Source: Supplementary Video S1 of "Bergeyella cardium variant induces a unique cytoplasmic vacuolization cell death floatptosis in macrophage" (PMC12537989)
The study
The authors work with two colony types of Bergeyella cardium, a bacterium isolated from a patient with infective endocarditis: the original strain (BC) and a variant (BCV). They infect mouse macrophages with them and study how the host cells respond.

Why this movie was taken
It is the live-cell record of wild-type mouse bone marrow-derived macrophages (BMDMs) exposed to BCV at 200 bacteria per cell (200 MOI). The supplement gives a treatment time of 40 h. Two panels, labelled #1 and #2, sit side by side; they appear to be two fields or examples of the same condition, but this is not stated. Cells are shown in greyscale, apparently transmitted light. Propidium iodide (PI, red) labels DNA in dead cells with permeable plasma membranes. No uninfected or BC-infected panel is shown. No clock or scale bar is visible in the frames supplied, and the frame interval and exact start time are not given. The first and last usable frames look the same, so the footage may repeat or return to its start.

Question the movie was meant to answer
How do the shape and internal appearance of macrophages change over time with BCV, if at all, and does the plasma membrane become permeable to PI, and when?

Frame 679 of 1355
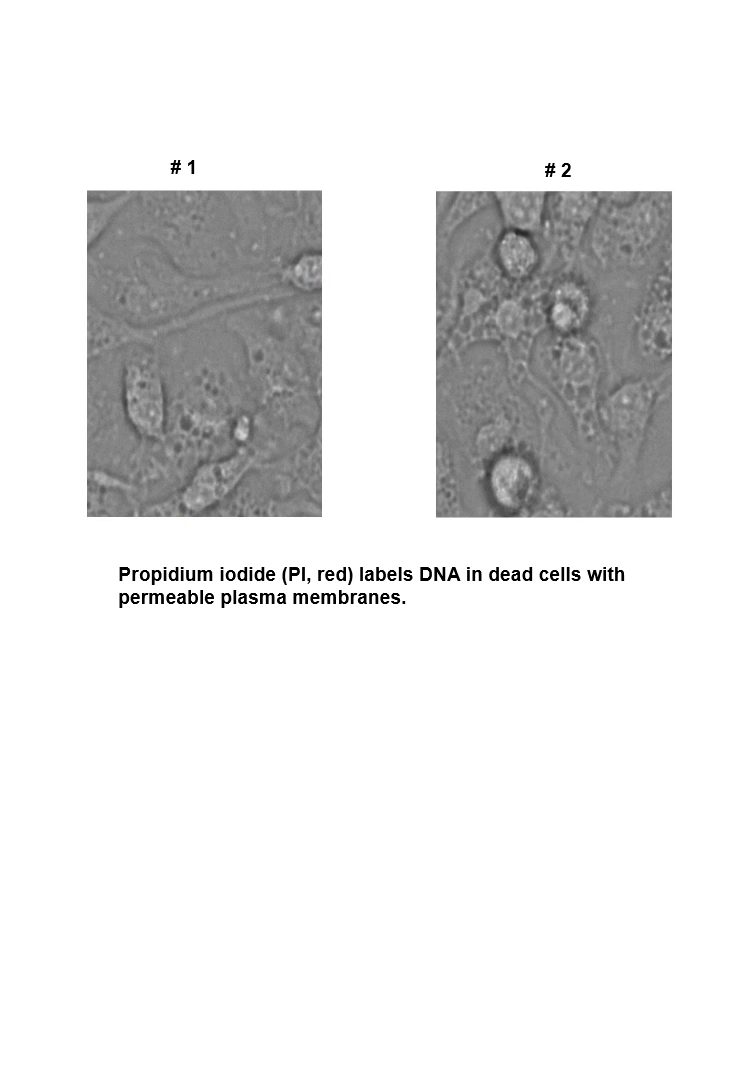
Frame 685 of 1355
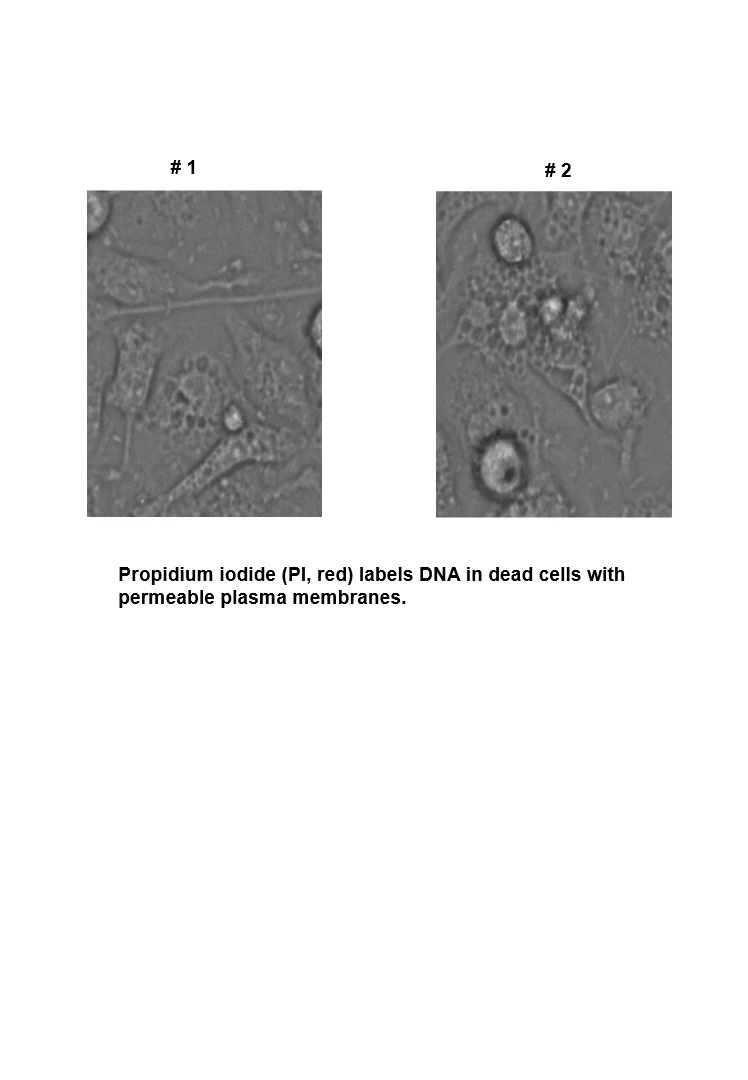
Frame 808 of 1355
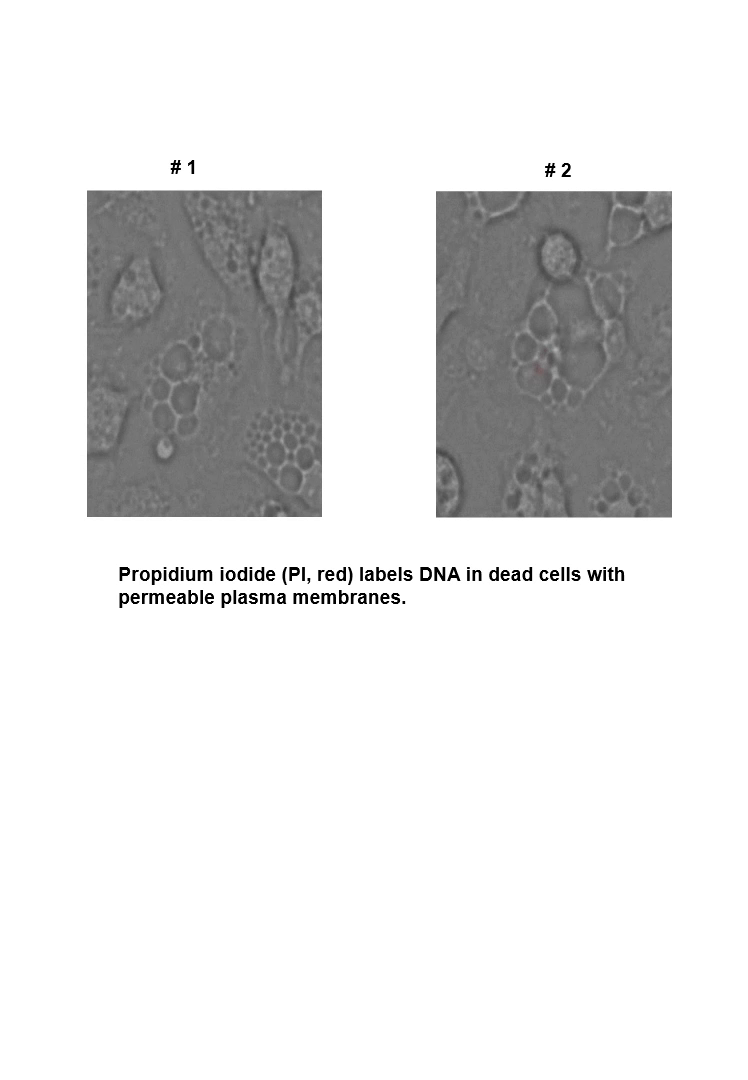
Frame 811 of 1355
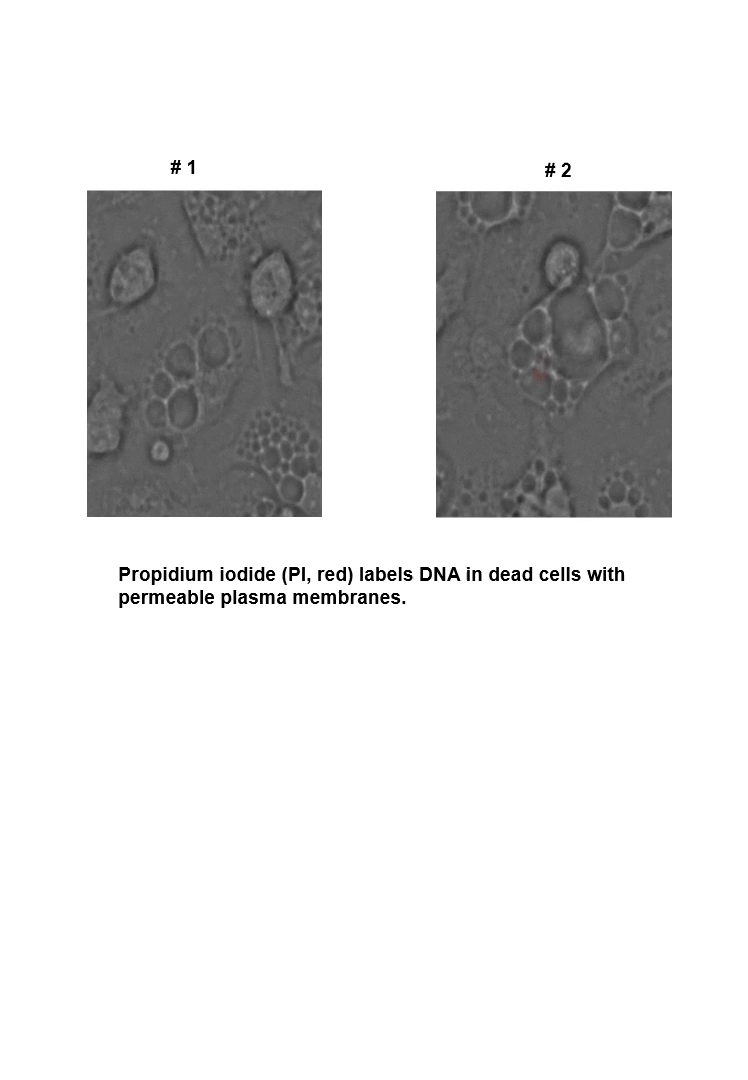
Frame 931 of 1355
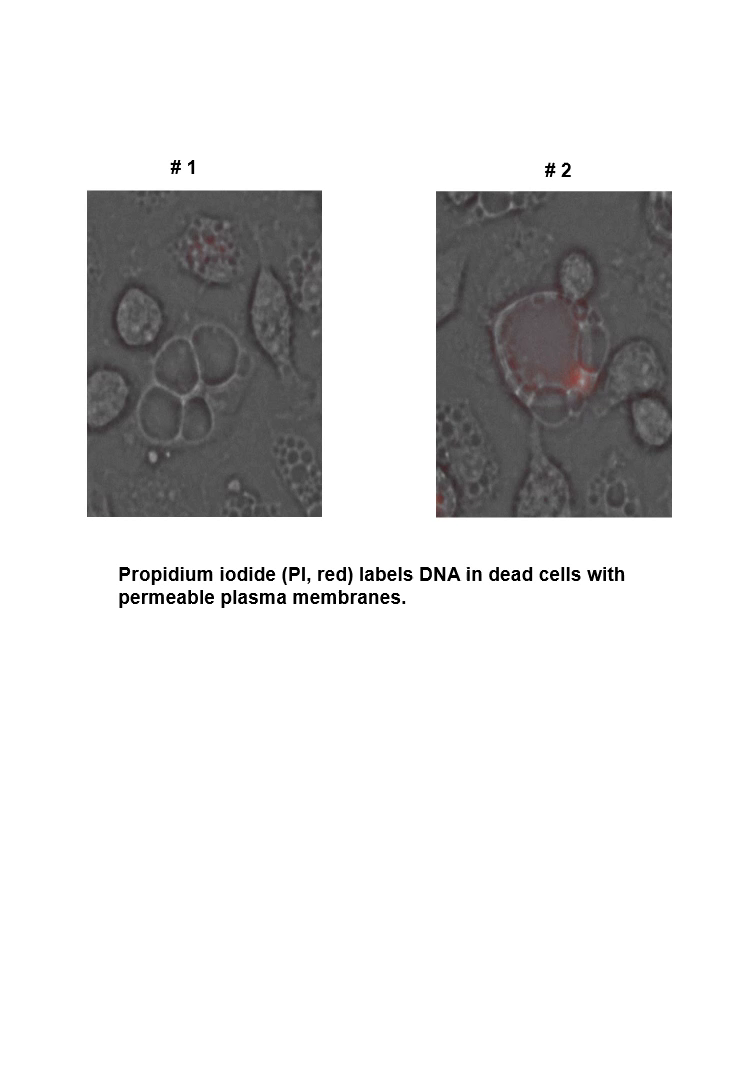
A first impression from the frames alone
Vacuole size does not predict membrane rupture. Seen: the giant-vacuole cell in #1 excludes PI to the end of its pass (658), while the rounded upper-left cell, the top cell and edge cells without giant vacuoles take up PI. The #2 giant-vacuole cell becomes PI-positive from about 880, at the stage #1 shows near 205. Inference: vacuolation and lysis may be separate outputs of BCV exposure, or a second trigger besides swelling may be needed.

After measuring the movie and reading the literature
One giant-vacuole macrophage stayed sealed, another leaked
Of two infected macrophages that grew a giant vacuole, one kept a death dye out until filming stopped and the other let it in, while about half of the neighbouring cells without giant vacuoles in the first field also let it in; two cells are too few to say whether vacuole size matters.

The tests that would decide this cannot be run on the movie: vacuole size against time to propidium iodide (PI) in many tracked cells, and PI per cell with vacuolation blocked. There are two giant-vacuole cells and no other movie. The paper's population data lean against the first reader's inference: amiloride and loss of Slc9a9 lower both vacuolation and death, though neither abolishes death.

Macrophages exposed to the BCV strain fill with vacuoles that fuse into giant ones. The observation itself holds. In panel #1 the central cell has one dominant vacuole by frame 541 and keeps it for 30 stills, to the end of its pass, with red signal near zero. The same measurement detects its neighbours: the upper-left cell goes from 0 to 15 near 565 and the top cell reaches 9-18 later. In panel #2 a giant-vacuole cell turns red from about 880, 13-16 stills after its vacuole became dominant, and the vacuole outline lasts about 47 stills more. So PI entry preceded vacuole collapse in that one cell, provided the red spot is its own nucleus, which no DNA stain confirms.

Counts weaken the wider claim. PI entered 1 of 2 giant-vacuole cells and about 4 of 8 cells without giant vacuoles in #1 (by eye). Excluding PI is therefore not unusual for either class.

Timing also cuts the other way. Frame 880 in #2 and about 205 in #1 are one time, not one stage. At 199 #1's largest vacuole was about 2100 pixels, so at matched time the more fused cell leaked first. Against a simple size threshold, #1 was at or above #2's onset size of about 5700 pixels from about 553 to 625 without PI. But it then shrank to about 5200, below that size, and filming stopped. Late rupture stays open.

The dying neighbours fit what the paper reports: apoptosis-like death in 21.35% of dead cells, with cleaved caspase-3 in non-vacuolated cells. For these particular cells that is inference; no caspase marker was filmed.

A point readers may miss: Fig. 2c, cited with the movie for late PI entry, shows the #1 cell, which shows no visible PI and never becomes positive in the movie.

Vacuolization without death is well known: a review says endolysosomal vacuolization is usually not the cause of death, MOMIPP and MOPIPP vacuolate alike but only one kills, and giant vacuoles can accompany survival. What is left as new is one cell.

Verdict: a real, ordinary observation, partly in the source; the inference cannot be judged from two cells.

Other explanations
1. Swelling causes rupture and #1 was filmed too briefly. For: censoring; #2 was ahead in fusion and permeable first; blocking vacuolation lowers death. Against: #1 was at or above #2's onset size from about 553 to 625 and then shrank without PI. About 0.45; overlaps with the best explanation.

2. PI display scaling hides weak signal. For: red haze rises in both panels together (rho 0.83), faint red is clipped to zero, and the upper-left cell flickers from 15 to 0 to 11.7. Against: #1's giant cell stays near zero in stills where neighbours read 10-18. About 0.1.

3. #2's red spot is engulfed debris, not its own nucleus. For: begins as a small wedge and rises over many stills while vacuoles stay intact. Against: ends as one large red disc in the collapsed cell. No Hoechst is shown. About 0.15. If true, PI entry before vacuole collapse is not shown.

4. #1's giant cell is dead without stainable DNA. Against: it keeps changing shape. About 0.05.

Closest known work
Nearest: PMC12537989 (source, opened). Same: BCV-infected BMDMs, non-vacuolated cells die by another route, PI comes late. Different: no per-cell vacuole-size against PI comparison.

PMC5342458 (review, opened): endolysosomal vacuolization is 'not the cause of cell death in most cases', including VacA and VCC.

PMC6335761 (opened): MOMIPP and MOPIPP vacuolate glioblastoma cells indistinguishably at 4 h, but only MOMIPP cells lyse.

PMC11542918 (opened): a giant single vacuole accompanies survival of detached epithelial cells.

PMC4355371, PMC7212415 (search abstracts only): viral vacuolization with death.

Left as new: only that 1 of 2 BCV giant-vacuole cells excluded PI for at least 30 stills.

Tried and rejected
Using #1's second pass as a replicate: rejected, a replay. Reading #2's lumen red as PI filling the vacuole: rejected, it comes and goes with haze in both panels. Automatic contours of #2 before PI: polar trace and watershed disagreed and the overlays were poor; replaced by hand ellipses checked on overlays, which are subjective. My first draft said #1's vacuole was similar to or above #2's: narrowed, since by 673 it is below #2's onset size. Areas in square micrometres: dropped, scale guessed by eye. Hours: no clock; matching Fig. 2c by eye puts the single vacuole at about 28 h and frame 580 near 30 h, approximate.

